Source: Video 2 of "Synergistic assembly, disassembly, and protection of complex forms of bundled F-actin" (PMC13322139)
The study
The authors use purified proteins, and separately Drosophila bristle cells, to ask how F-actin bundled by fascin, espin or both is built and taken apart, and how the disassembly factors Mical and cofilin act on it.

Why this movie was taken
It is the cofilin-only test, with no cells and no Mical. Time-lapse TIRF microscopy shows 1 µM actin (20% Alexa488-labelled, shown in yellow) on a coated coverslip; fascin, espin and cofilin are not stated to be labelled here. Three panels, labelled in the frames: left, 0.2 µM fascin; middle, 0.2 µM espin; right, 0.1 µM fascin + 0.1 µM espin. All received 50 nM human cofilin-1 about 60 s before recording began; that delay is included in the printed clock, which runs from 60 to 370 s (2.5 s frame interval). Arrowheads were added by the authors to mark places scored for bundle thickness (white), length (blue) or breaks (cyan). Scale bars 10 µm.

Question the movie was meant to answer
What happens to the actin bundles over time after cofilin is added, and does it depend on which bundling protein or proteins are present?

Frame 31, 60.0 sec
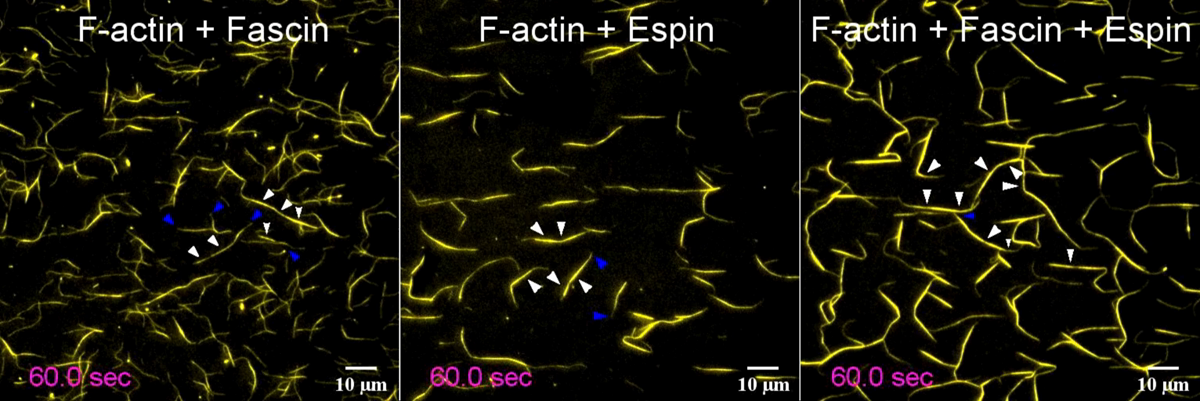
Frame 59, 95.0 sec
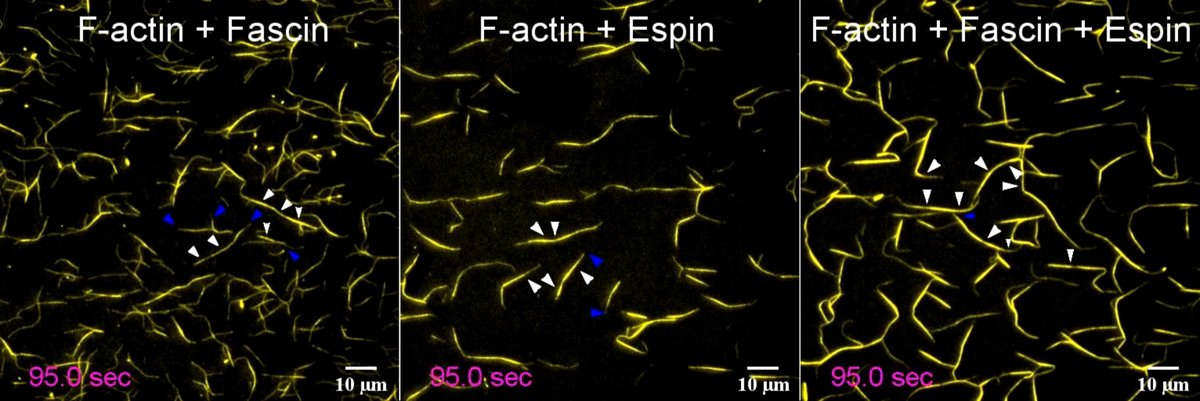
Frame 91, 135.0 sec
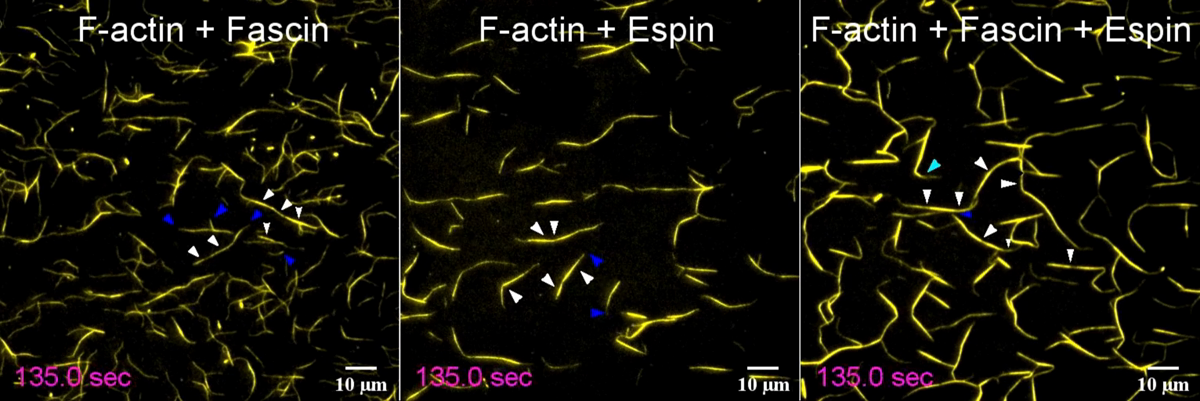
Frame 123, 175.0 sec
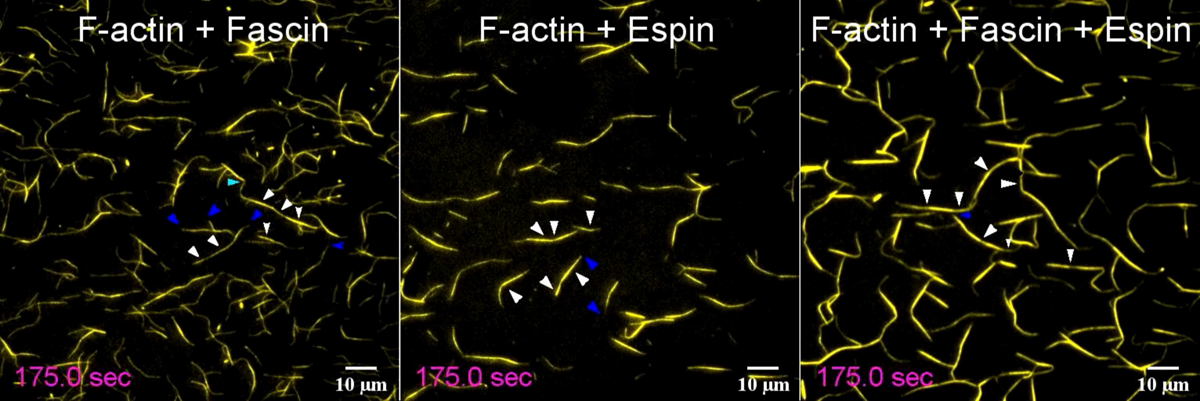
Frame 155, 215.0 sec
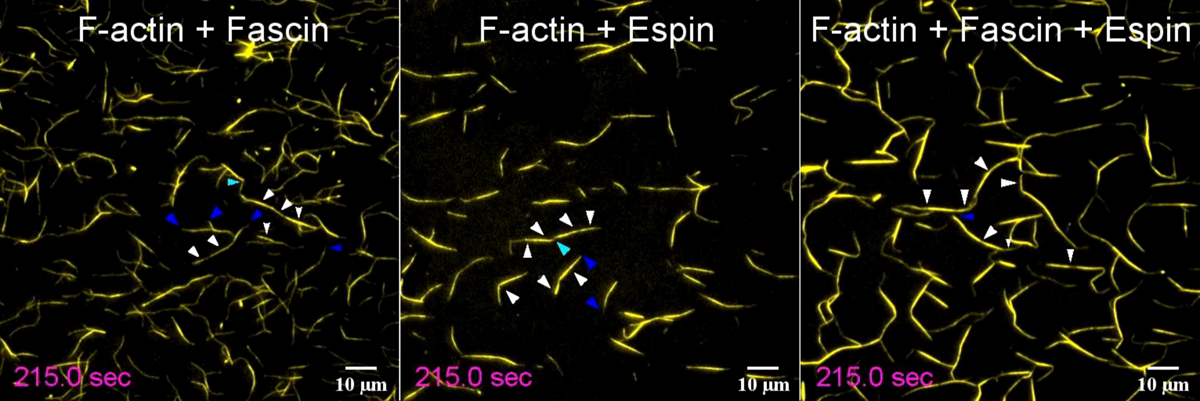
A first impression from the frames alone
The late 'break' on the central bundle appears where the bundle had slipped and realigned earlier. Seen in frames: the right part lies offset at 60 to 70 s, again near 112 to 120 s and near 167 to 182 s, and is in line between these times. The notch scored from 330 s, clearer by 350 to 370 s, lies at about the same distance from the central break as the offset seen at 175 s. The notes treat the slip and the later break separately. Inference: the bundle probably had a weak overlap joint before any visible break, and the late break may be that joint losing filaments or crosslinks, not cofilin cutting a uniform shaft. If so, scored breaks mix true severing with joint failure.

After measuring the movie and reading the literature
A late bundle 'break' sits on an earlier joint
In this cofilin movie, one of six sampled break marks in the espin panel lies where two actin shafts were already overlapping and swinging like a hinge when recording began, so it is not a cut through a uniform cable, but whether the joint came apart by itself or cofilin cut it cannot be told.

A bundle that looks like one long cable can be two shorter ones stuck together. The central espin bundle here looks like such a case. In the first recorded images its right arm lies beside the end of the main shaft, overlapping it by about 1-2 µm. Over two minutes the arm swings between an offset and an in-line pose while its outer end stays almost in place. The first reader called this slipping; it is mainly pivoting. The double shaft is commonest at this point and is not seen there after 197 s.

The late notch is at the same place. After correcting 12 px of drift, the mean positions differ by about 0.1 px, and both lie about 7.7 µm from the central break. The observation stands, for one joint in one bundle.

Its meaning is less secure. The tests that would settle it cannot be run: there is no image before cofilin, no cofilin-free panel in Video 2, no labelled cofilin and only one actin colour. When scored, the notch was no deeper than the dip at 60-78 s (0.65 against 0.64), and signal still bridged it at the end. Within this bundle the joint lost 46% of its signal while the equally bright arm beside it lost 26%, so loss there was preferential. But two other points lost 39-42%, and by a coarser measure 17 of 26 similarly bright bundles lost as much as the joint. The central break is different: it fell from 0.82 to 0.44 within 5 s.

Six marked break sites were examined in the espin panel. Only this one had a double shaft. One was a thin swinging neck, one a bend with a mild dip and three were thin tails or tips. That pattern fits thin places failing first at least as well as joints failing. A nine-panel test of gaps against earlier dips was positive in four panels and negative in five, including this one.

The paper already says, for Mical, that thinning sites become severing sites. Fig. 5B shows the offset at 60 s without comment and later marks severing at this site; Fig. S4E gives only rates. Severing was counted over the first 60 s of imaging, so this late mark should not affect the plotted value. Joints between merged fascin bundles that may later break are known (PMC9479110). What is new is one espin example under cofilin.

Two images are out of order, at 95 and 257.5 s; cyan marks at 257.5 s belong to a late image.

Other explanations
1. Ordinary thinning shows first at a dim place (0.3). For: the dip was present from the start; its depth changes little to 350 s; its box loss is typical of the panel (17 of 26 bundles lose as much); three other marked sites are plain thin tails or tips. Against: the neighbouring arm of equal starting brightness lost 26% against 46%, which also argues against a display-scaling effect.

2. Cofilin acting on a thin or overlapped place (0.4). For: fascin work reports slower cofilin cluster initiation on larger bundles and local unbundling at clusters (PMC10949937). Against: nothing direct; untestable here because cofilin is unlabelled.

3. A cut through a uniform shaft that coincides by chance (below 0.05). The shaft is visibly not uniform at 60 s; chance match about 8%.

4. A fragment severed before recording that re-attached. The authors' reply allows re-association of severed fragments. Compatible with a joint; about 0.2 as its origin, not exclusive of 1 and 2.

5. Artefact (about 0.03). Drift removed, arrowhead colours masked, two misplaced images excluded; the offset spans many consecutive images.

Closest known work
Nearest: PMC9479110 (opened, keyword passages). Fascin bundles in TIRF hold crosslinked and single-filament stretches; bundles merge; connections between them are unstable or stable, with a marked site of later breakage. Same: joints between merged bundles can fail. Differs: fascin, and no cofilin break scoring in the passages read.

PMC10949937 (opened, keyword passages): cofilin fragments fascin bundles at co-localised clusters, with slower initiation on larger bundles and local unbundling. Same: local bundle size matters. Differs: labelled cofilin, fascin, no pre-existing joints in the passages read.

PMC13322139 (source, opened): thinning sites become severing sites, stated for Mical.

What is left as new: one espin-bundle example, under cofilin, in which a mark scored as severing lies on an overlap joint visible from the first image. Rajan et al. 2023c was not among the search results and was not read.

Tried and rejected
The nine-panel gap test was negative in 5 of 9 panels; in this espin panel it picked up moving bundles and did not list this joint as a gap. The panel-wide matched control did not single out the joint (17 of 26 bundles lost as much), although the box is coarse. Axial slipping was rejected: the outer end hardly moves while the arm rotates. Reading the 257.5 s cyan mark as an early break was rejected: misplaced image. The idea that this mark biases the plotted severing rate was rejected: it lies outside the stated 60 s count. Generality to espin bundles or to cofilin severing as a whole is not claimed.

